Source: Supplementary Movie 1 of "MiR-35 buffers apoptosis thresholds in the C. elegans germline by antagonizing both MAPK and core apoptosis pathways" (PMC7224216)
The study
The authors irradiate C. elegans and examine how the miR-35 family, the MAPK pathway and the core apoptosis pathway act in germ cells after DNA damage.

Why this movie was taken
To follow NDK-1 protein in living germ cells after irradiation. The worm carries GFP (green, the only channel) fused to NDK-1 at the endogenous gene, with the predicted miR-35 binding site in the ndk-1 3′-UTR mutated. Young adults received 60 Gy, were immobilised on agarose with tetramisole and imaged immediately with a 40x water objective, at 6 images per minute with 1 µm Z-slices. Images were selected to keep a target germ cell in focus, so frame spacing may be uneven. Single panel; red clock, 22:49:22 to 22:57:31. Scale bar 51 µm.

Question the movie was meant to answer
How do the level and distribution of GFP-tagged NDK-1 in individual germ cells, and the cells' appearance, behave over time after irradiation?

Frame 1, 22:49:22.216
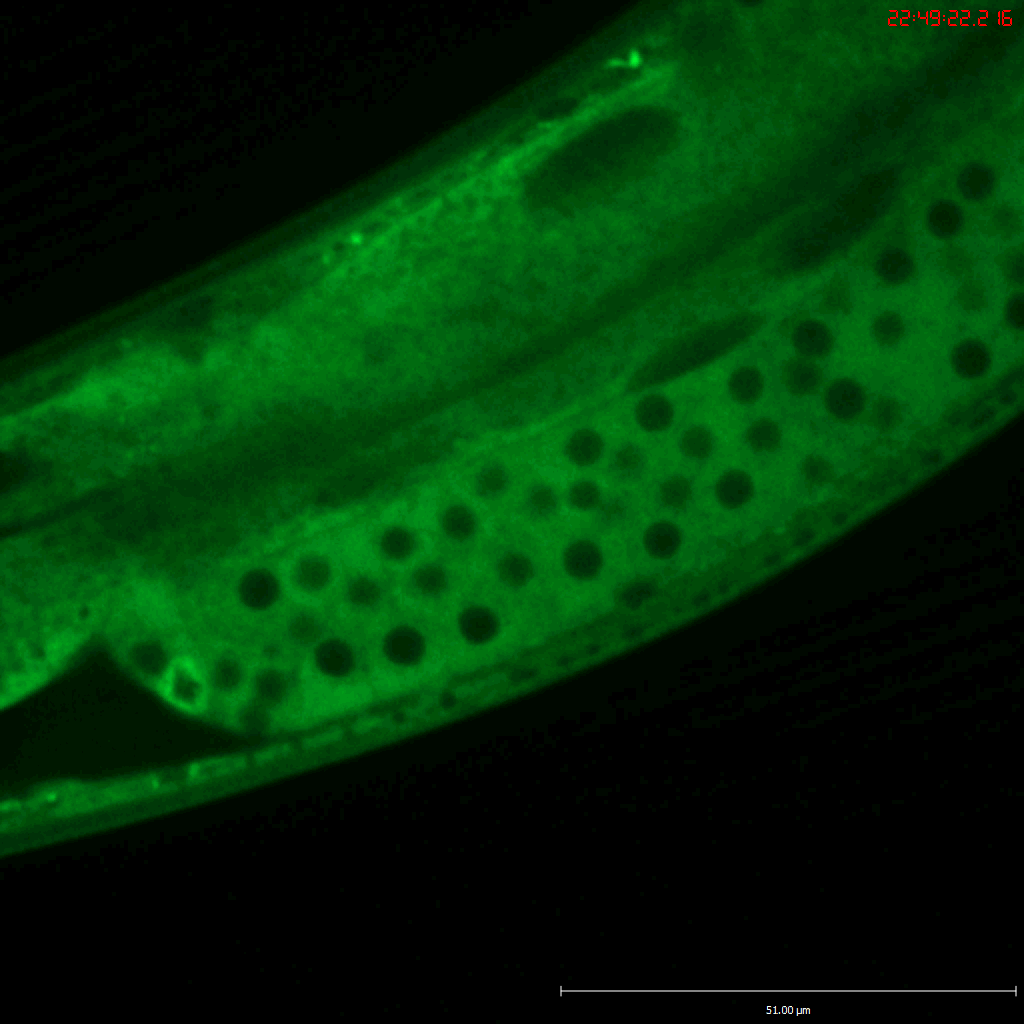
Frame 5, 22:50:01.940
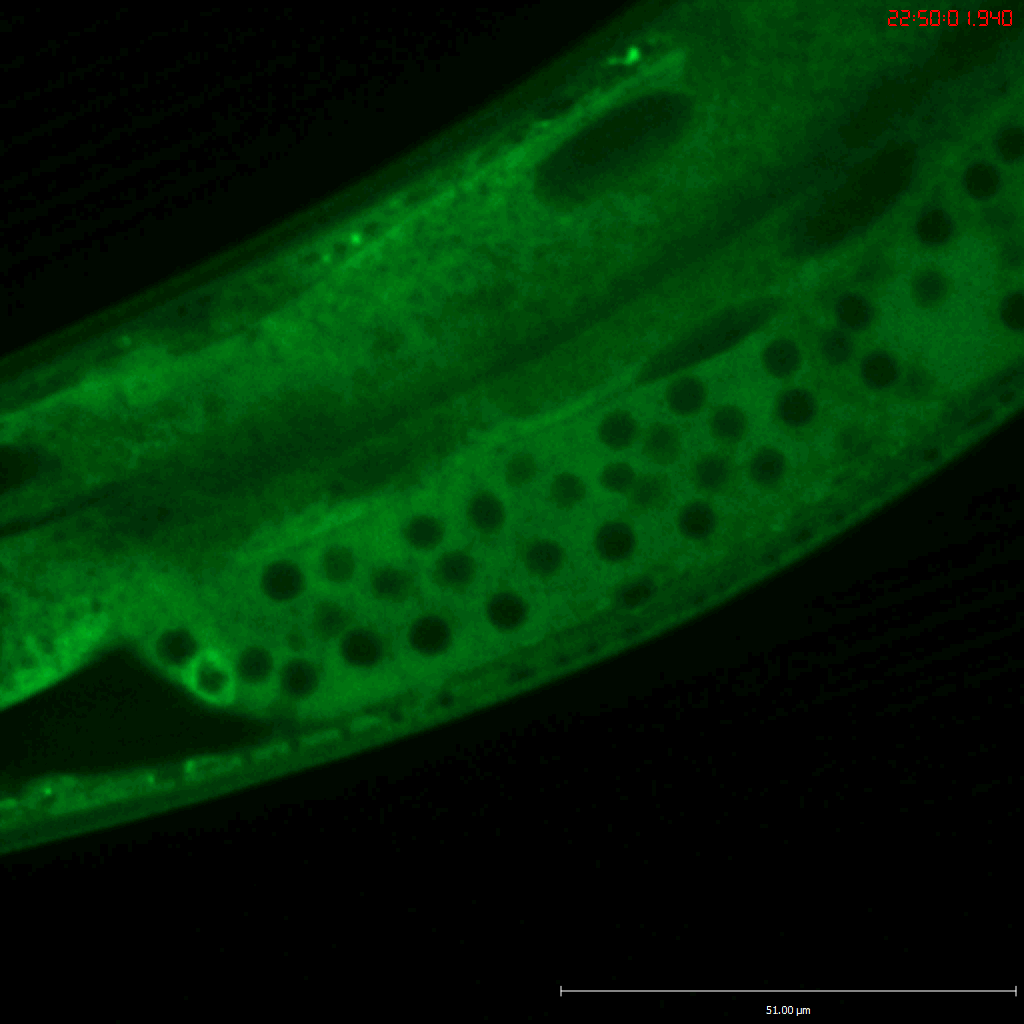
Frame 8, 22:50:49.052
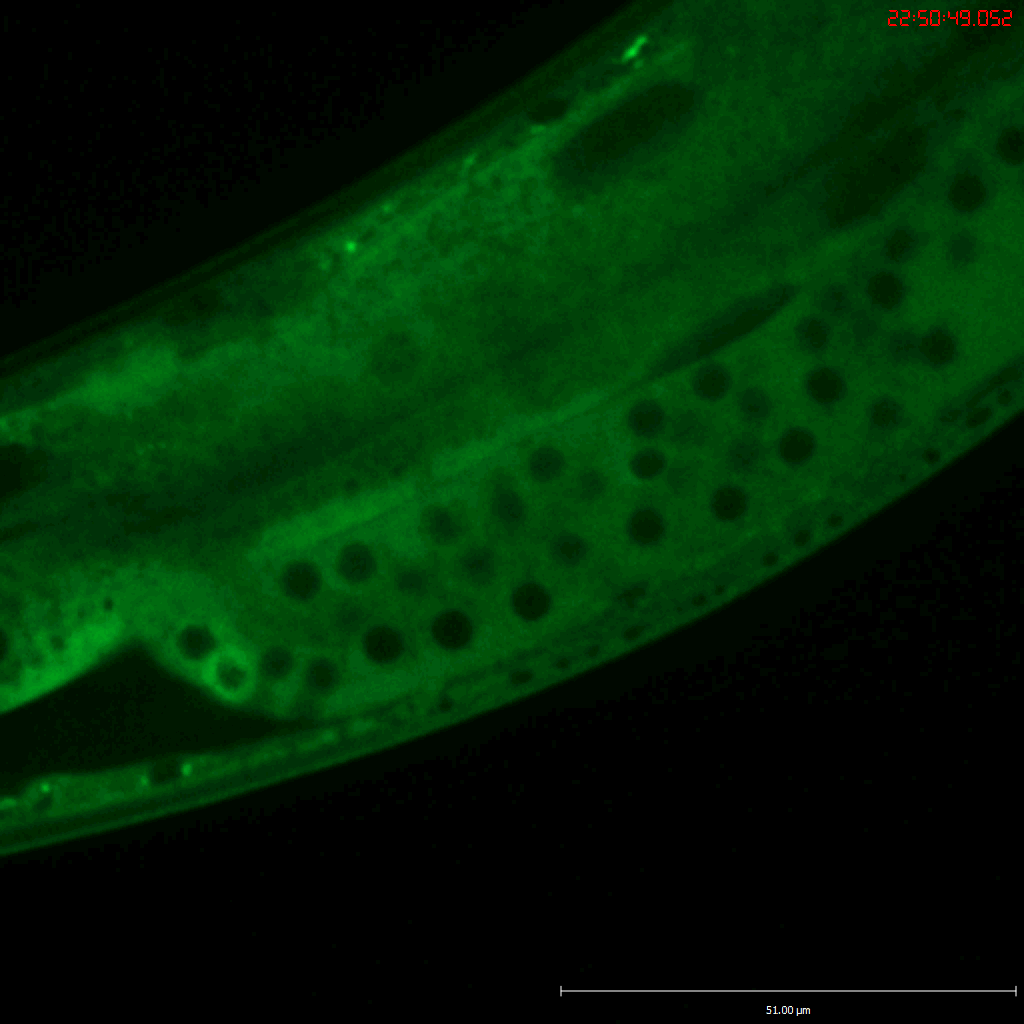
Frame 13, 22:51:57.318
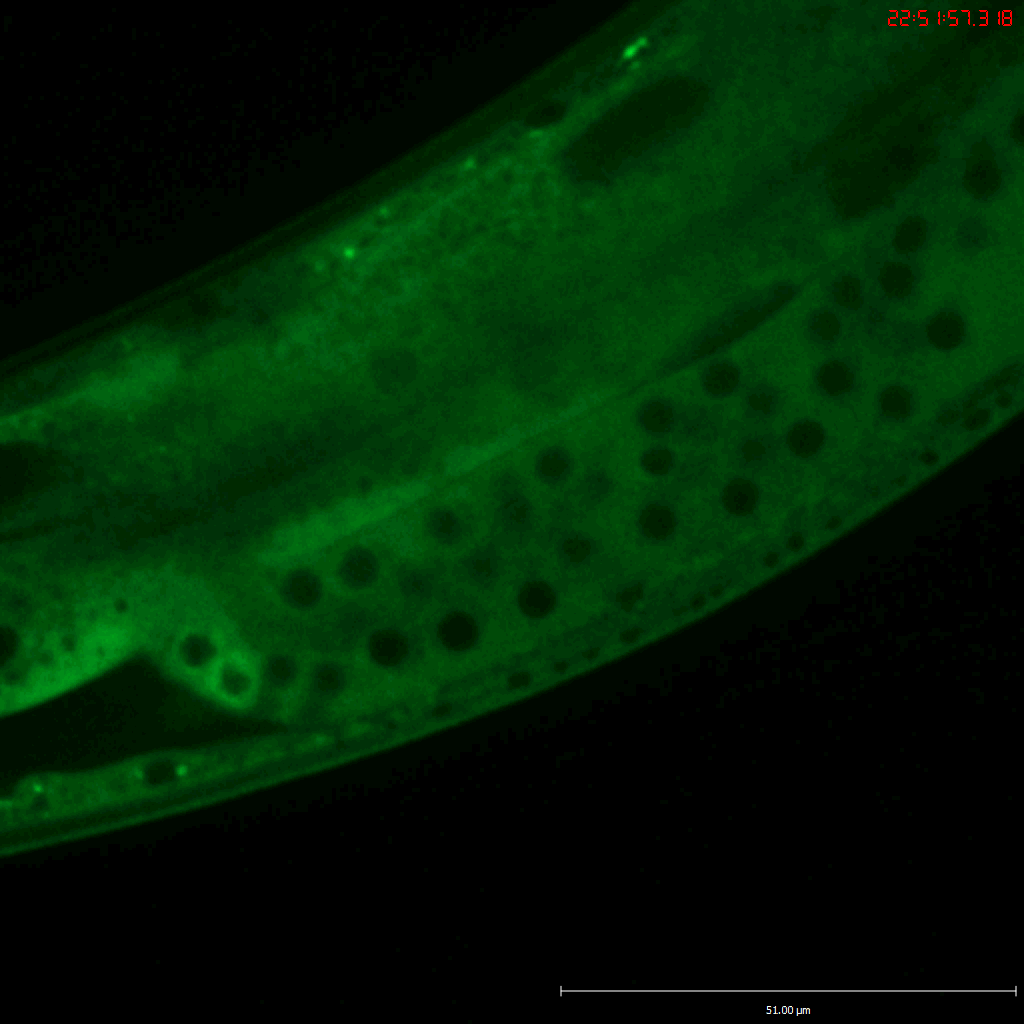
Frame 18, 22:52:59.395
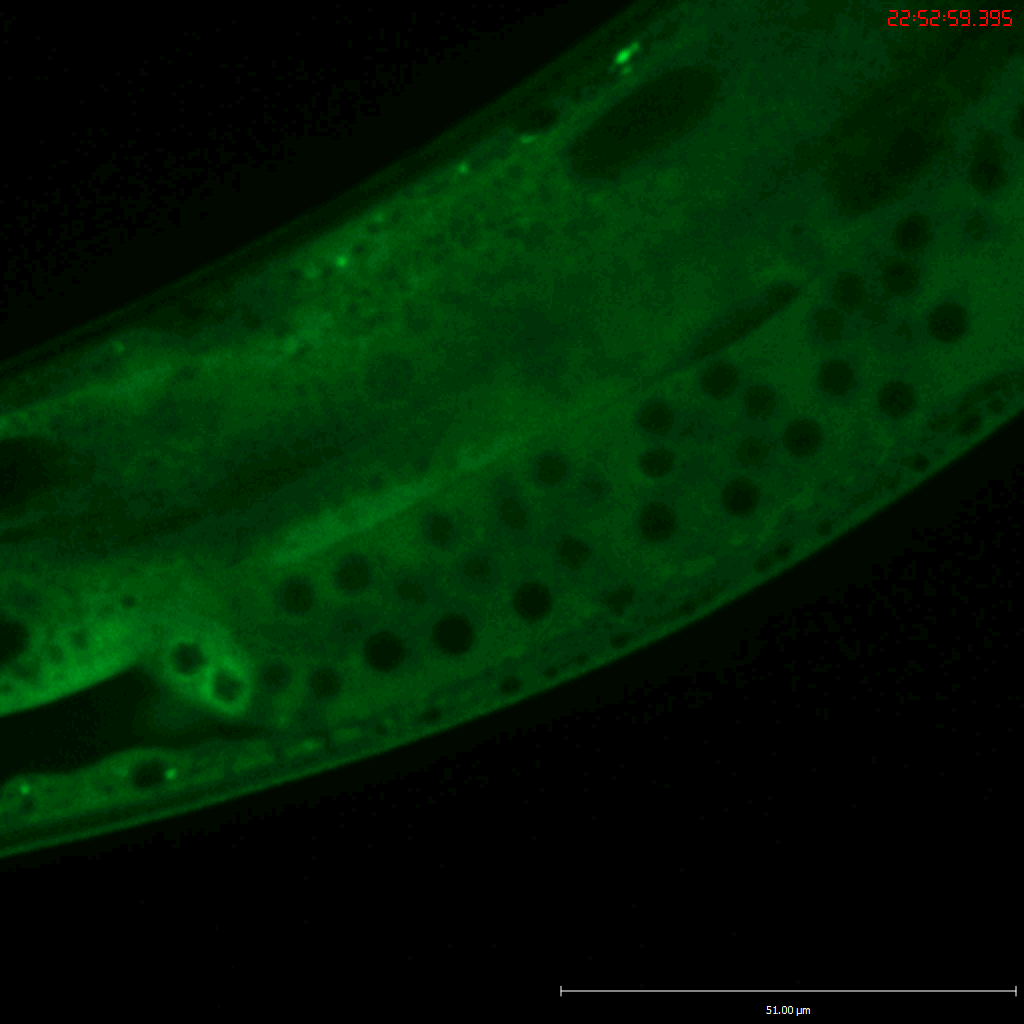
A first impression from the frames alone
A second, adjacent cell gains an NDK-1 rim within minutes, and the relative rise precedes most of the narrowing of its centre. Seen: this neighbour starts with a round dark centre and cytoplasm about level with the germline. By frame 8 its relative NDK-1 level is up while the centre is still round. By frames 18-23 it has a closed ring and a smaller, angular centre, matching the first cell. Its own brightness mainly holds while the germline dims. Inference: NDK-1 enrichment may come before nuclear condensation in a cell leaving the syncytium, or sheath may wrap the cell before it shrinks. Main rival: slow axial drift through a body that already existed, since the section clearly changes over the movie.

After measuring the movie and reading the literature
Second dying germ cell gains an NDK-1 rim
Beside an already bright-ringed germ cell in an irradiated worm, a second cell becomes about twice as bright as the fading tissue around it while its nucleus gets smaller; the paper already shows this very cell, and the claim that brightness comes before shrinkage does not hold up.

The tests that could carry the ordering claim came out against it or cannot be run. Whether brightness leads narrowing depends on where the nuclear edge is drawn: a lead of one to four frames at two thresholds, a reversed order at the third, with most intervals touching zero. In Movie 2, 0 of 1 cells shows the order. Raw stacks, an inert fluorophore, membrane, histone and sheath markers, and an unirradiated control are not available here.

What is seen is a real change in 1 of 1 neighbour cell. At the bend of the gonad, one germ cell already wears a bright NDK-1 ring when the movie opens. The cell beside it gains a ring over 23 frames: its rim goes from 0.98 to 2.19 times germline cytoplasm, or about 0.95 to 1.70 against a closer control, while three ordinary nuclei stay between about 0.7 and 1.3. Its nuclear section falls by about a quarter. Four of five other tracked nuclei stay within 5%, but one control also lost 21% as it left focus, so some of the loss could be focus.

The cell itself does not brighten. Its rim stays near 100 grey levels while germline, intestine and other tissue fade to half or less. The timing of the relative rise is largely the timing of the fading. If that fading is bleaching, the cell retains or concentrates NDK-1; this is inferred.

In Movie 2 one cell gains a rim too, over about 40 clock minutes, but its nucleus was already small and notched, and ring and shrinkage then advance together.

The clock also misleads. Fig. 3D shows this worm, its arrowhead on this neighbour, over 31 minutes rather than 8. Geometry fits put the first three panels at about frames 2, 11-14 and 16-18. The printed clock probably records export, not acquisition (inference).

The best account is ordinary: a germ cell rounds off and compacts while dying. Published live imaging describes quick cytoplasm loss, channel closure, then slow compaction, with bridges closed 30-45 minutes before a corpse appears. Sheath signal may contribute: an NDK-1 reporter marks sheath cells round dying germ cells, and both nuclei end in one bright body. Synthesis, favoured by the authors, is untested here.

The source paper reports and pictures this event. Supplementary Fig. 4 could not be opened. No new biological claim remains; the useful remainder is a caution about fading, frame selection and the printed clock.

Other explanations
1. New NDK-1 synthesis before death, the authors' reading (about 30%, may co-occur). For: more bright cells in seed-site mutants, Fig. 3F. Against: no absolute rise in f5-23. Needs an inert fluorophore; cannot be run.
2. Axial drift through a body that already existed (about 20% as main cause). For: the section changes greatly, cell softer at f1, frames hand-selected, and c1 lost 21% of its section. Against: rise is smooth over 20 frames; 4 of 5 other nuclei keep their section; none of three ordinary nuclei gains a comparable rim. Needs raw stacks; cannot be run.
3. Sheath wrapping (about 25% as contributor). For: NDK-1::GFP reported in sheath cells round dying germ cells (PMC3962447); both nuclei end in one bright body. Against: authors place the signal in germ cytoplasm with a membrane marker, Fig. 3I,J. Needs a sheath marker; cannot be run.
4. Uneven fading or display scaling alone (about 10%). For: clipped black level, shifts at f24 and f40. Against: three references and pedestal test; does not explain the smaller nucleus.

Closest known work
Nearest: the source, PMC7224216 (opened): same cell, same claim. Left over: order of ring against nuclear narrowing, which the pixels do not support.
PMC6053125 (opened): dying germ cells lose cytoplasm quickly through an open ring channel, then slowly compact cytoplasm and nucleoplasm after closure; shrinkage can occur without apparent nuclear shrinkage and may be nearly complete before engulfment. Same sequence; NDK-1 not followed.
PMC11376560 (opened): rachis bridges fully constricted 30-45 min before corpse formation. No NDK-1 in passages read.
PMC3962447 (opened): NDK-1::GFP transgene strong in sheath cells around dying germ cells; stills, different reporter.
PMC8548275 (opened): shrinking germ cells are extruded and die. No NDK-1 in passages read.
PMC6819981 (not opened, abstract opening only): NDK-1 promotes phagocytosis with dynamin.

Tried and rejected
Order test in Movie 1: not robust; lag +1 to +4 frames at 30% and 50% edges, -1 to -2 at 70%. Order test in Movie 2: rim/reference stayed 0.94-0.99 in f1-9 while the nucleus was already smaller and notched (1,134-1,197 px against 1,251-2,300 for 10 readings of other nuclei, some merged or out of focus); from about f10 to f18 rim (1.07 to 1.22) and area (1,007 to 783) moved together. Its rim brightness also barely rose (about 102 to 111) as the reference fell. Display pedestal as sole cause: rejected, 1.60 remains. Drift as sole cause: disfavoured, not excluded. Tracking failed in f40, and c1, c2 changed identity about f27; those values not used. f24 onward not used for absolute brightness.

